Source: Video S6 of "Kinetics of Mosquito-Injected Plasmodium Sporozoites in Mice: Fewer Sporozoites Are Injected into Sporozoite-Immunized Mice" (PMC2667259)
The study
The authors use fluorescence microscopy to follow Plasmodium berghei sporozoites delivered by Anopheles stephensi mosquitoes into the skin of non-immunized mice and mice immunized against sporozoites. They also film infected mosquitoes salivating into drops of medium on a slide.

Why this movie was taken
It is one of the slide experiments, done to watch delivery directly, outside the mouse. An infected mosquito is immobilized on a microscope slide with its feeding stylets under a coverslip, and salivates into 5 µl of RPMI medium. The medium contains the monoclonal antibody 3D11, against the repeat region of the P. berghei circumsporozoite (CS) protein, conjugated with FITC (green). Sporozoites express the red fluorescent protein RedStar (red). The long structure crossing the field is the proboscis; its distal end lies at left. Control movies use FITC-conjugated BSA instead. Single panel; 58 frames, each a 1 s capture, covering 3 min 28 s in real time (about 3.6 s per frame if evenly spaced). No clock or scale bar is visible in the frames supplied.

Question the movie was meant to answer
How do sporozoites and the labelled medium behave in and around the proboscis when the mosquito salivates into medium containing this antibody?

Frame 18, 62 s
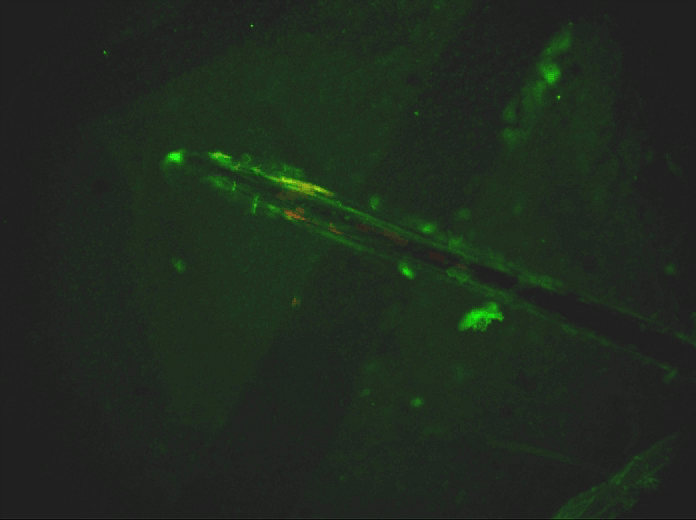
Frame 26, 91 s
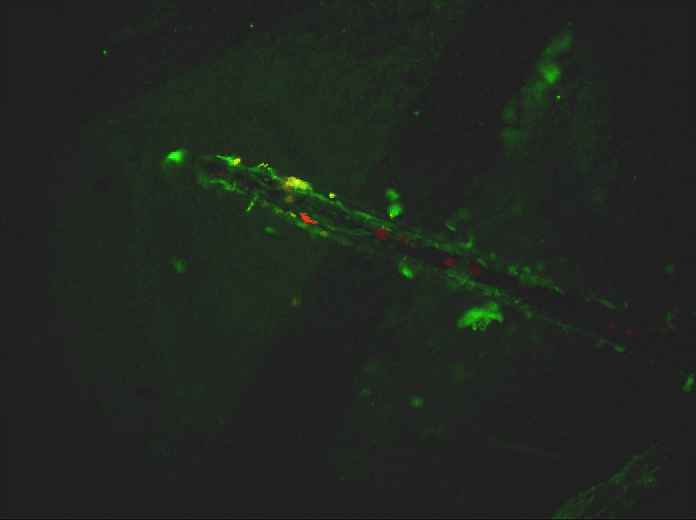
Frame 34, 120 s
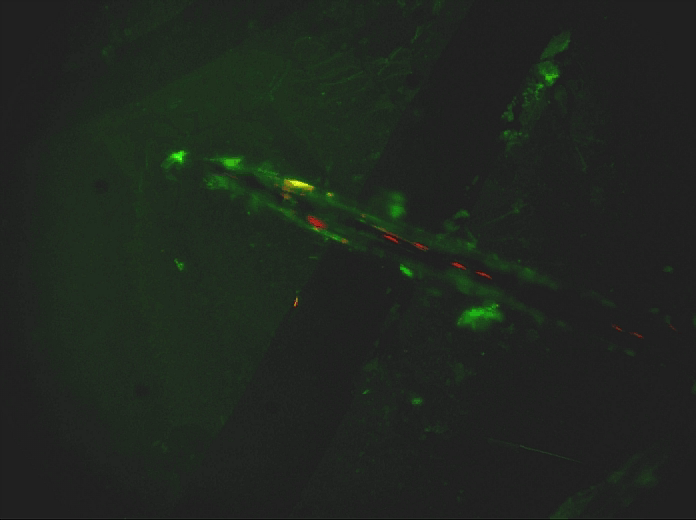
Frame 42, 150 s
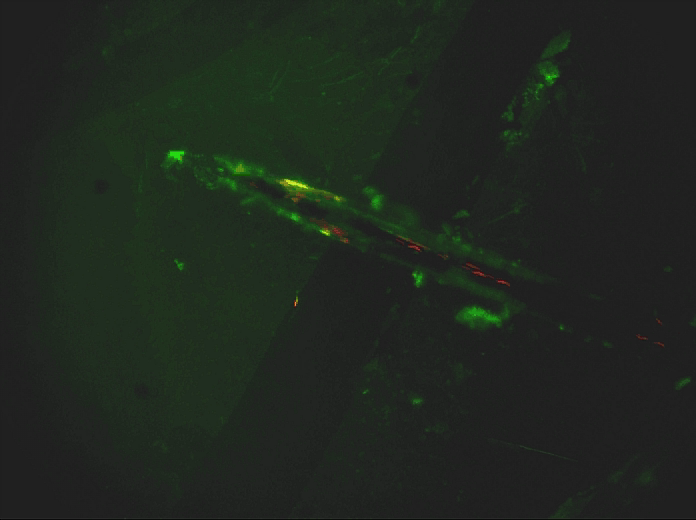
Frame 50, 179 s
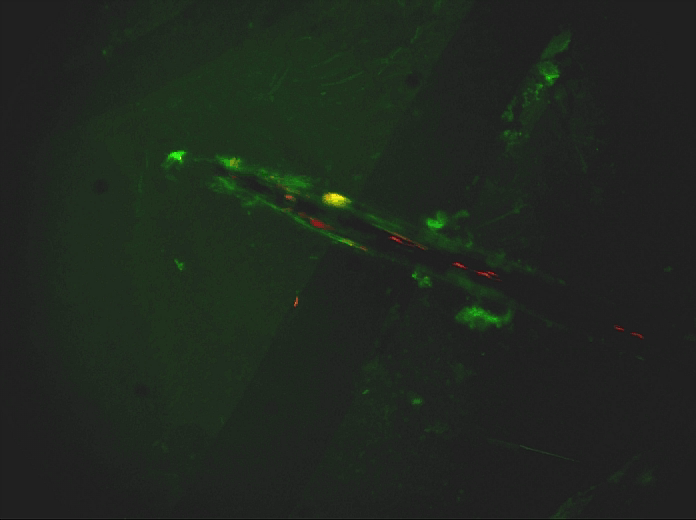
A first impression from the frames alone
Several separate elements shift headward together at about 131-142 s, as if the mouthparts changed state once. Seen: the compact FITC clump touching the underside of the shaft changes little in position from 0 to 128 s. By 135 s it is ragged and roughly a parasite length farther headward, and it never returns. In the same window the travelling sporozoite departs, a labelled body on that stylet edge lies farther headward, and the crescent clump begins to grow a headward tail. The free sporozoite and the tip cap do not move, so the stage did not shift. Inference: a single mechanical event, such as a larger stylet stroke, partial withdrawal of one stylet or a suction attempt, could have moved material both outside and inside. The notes treat these as separate events.

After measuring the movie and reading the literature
Labelled clumps shift along a mosquito's sliding mouthparts
In one restrained mosquito whose mouthparts slide back and forth throughout, one stained clump and one malaria parasite shift toward its head in the same 3.6-second interval, but the other four moving items do so at other times or gradually, so one common event is not shown.

The cause of these shifts is untested, and the one available test mostly went against dragging by the stylets. If outer blades pull material headward, steps should occur as the core moves tipward. That was clear in 1 of 4 cases, weak in two and reversed in one.

What is seen first is constant motion. Along the shaft, the core carrying red sporozoites slides 25-35 px, about two parasite lengths, and material on the upper outer edge slides the other way, from start to finish. Any claim of one change of state must be set against this.

The central sighting is real. A green clump under the shaft stays within about 1 px for frames 21-37, is about 20 px headward and ragged in frame 38, and never returns, while the free sporozoite stays put. In the same interval the travelling sporozoite leaves: it had crept 16 px over eight frames, then is 17 px farther on in frame 38 and passes parasites that stay still.

But these are 2 of 6 moving elements. The crescent's upper lobe rearranges one frame earlier and its edge advances by frame 40, though its body does not shift. The lower-edge body moves gradually. The yellow body stretches at frame 41 and steps at 43, and the upper clump climbs over about frames 41-52. The core makes no unusual stroke at the key interval. It does rest 7-8 px farther headward from frame 34, some 14 s too early and with overlap.

Of 9 outside elements compared at similar phase, 3 end more than 15 px headward, one is uncertain and 5 do not shift. Between earlier periods the upper clump's position fell 17 px, although its early identity is unsure.

I favour loosely stuck material being displaced at different times by continuing reciprocation, at about even odds. A single event remains possible, as does coincidence between a detaching clump and an independently moving parasite. Suction cannot easily move a mid-shaft clump outside the tube while the nearby free sporozoite stays still. A longer unrecorded gap cannot be excluded.

It does not repeat. In the other antibody movie the shaft clump only drifts, and inner sporozoites step tipward together without it. The BSA control had no comparable clump in the frames checked.

The paper reports suction and stasis, and Figure 7 does not show this. Opposed labrum and maxilla movement is already described for insertion. What remains is a small, single-mosquito description; high-speed recording with a clock would settle its cause.

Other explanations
1. One mechanical change, the first reader's view (about 15%). For: 2 of 6 moving elements share an interval, the crescent changes within 3 frames, and the core rests 7-8 px farther headward from frame 34. Against: no large stroke captured at 37-38, the rest shift leads by 4 frames, one element is gradual, two follow at about frames 41-48, and the crescent body does not move.
2. Unrelated coincidence: clump detaches by itself while the sporozoite moves by its own motility or by drag (about 20%). For: the sporozoite was already creeping and passes neighbours that stay put; in S5 inner sporozoites step without any jump of the outer clump. Against: same interval in this movie. Gliding was not separated from drag.
3. Suction of medium moving the outside clump (about 3%). For: the paper reports suction into the distal proboscis. Against: the clump is outside, mid-shaft, and the free sporozoite is still.
4. Longer gap between frames 37 and 38 (about 5%). For: the sporozoite's 17 px step is about twice its next ones. No clock, so untested.
5. Stage, focus or splice artefact (about 2%). A focus or registration change occurs at frames 27-28, not at 37-38.
About 5% left for causes not listed.

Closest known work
Nearest: PMC7376018 (opened). Its introduction summarises opposed reciprocating movements of labrum and notched maxillae during insertion, with notches anchoring tissue as maxillae retract. Same: opposed axial sliding. Different: insertion in tissue, no labelled clumps or sporozoites. Left as new: only that, in one mosquito on a slide, 3 of 9 outside labelled elements shifted headward by over 15 px; that notches cause it is untested.
PMC3521732 (opened): mobile mouthparts and a toothed maxilla moving along the labrum in skin. Different: no carriage of outside material described in passages read.
PMC2667259 (source, opened): suction and stasis, no clump shift.
PMC5861067 (listing only): two-pump and burst-mode drinking; not opened.
Frischknecht et al. 2004, the assay's origin, was not found and not read.

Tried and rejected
Stage drift: rejected. Larger stroke at 37-38: none captured. Common change point: rejected, best points 38, 40, 43, 48. Steps timed to distal core movement: 1 of 4 clear, one opposite. 'Every shift is headward': withdrawn, because the upper clump's early phase-matched position fell 17 px and the upper debris 12 px. Whole crescent shifting: rejected, body +0.9 px. Upper clump as a single step: phase-matched frames show a climb. Repeat in S5: none. Discarded measurements: sporozoite track after frame 38, which locked onto a static neighbour; step fit on the core, degenerate covariate; S5 tip position, which may be contaminated by sporozoites near the tip.

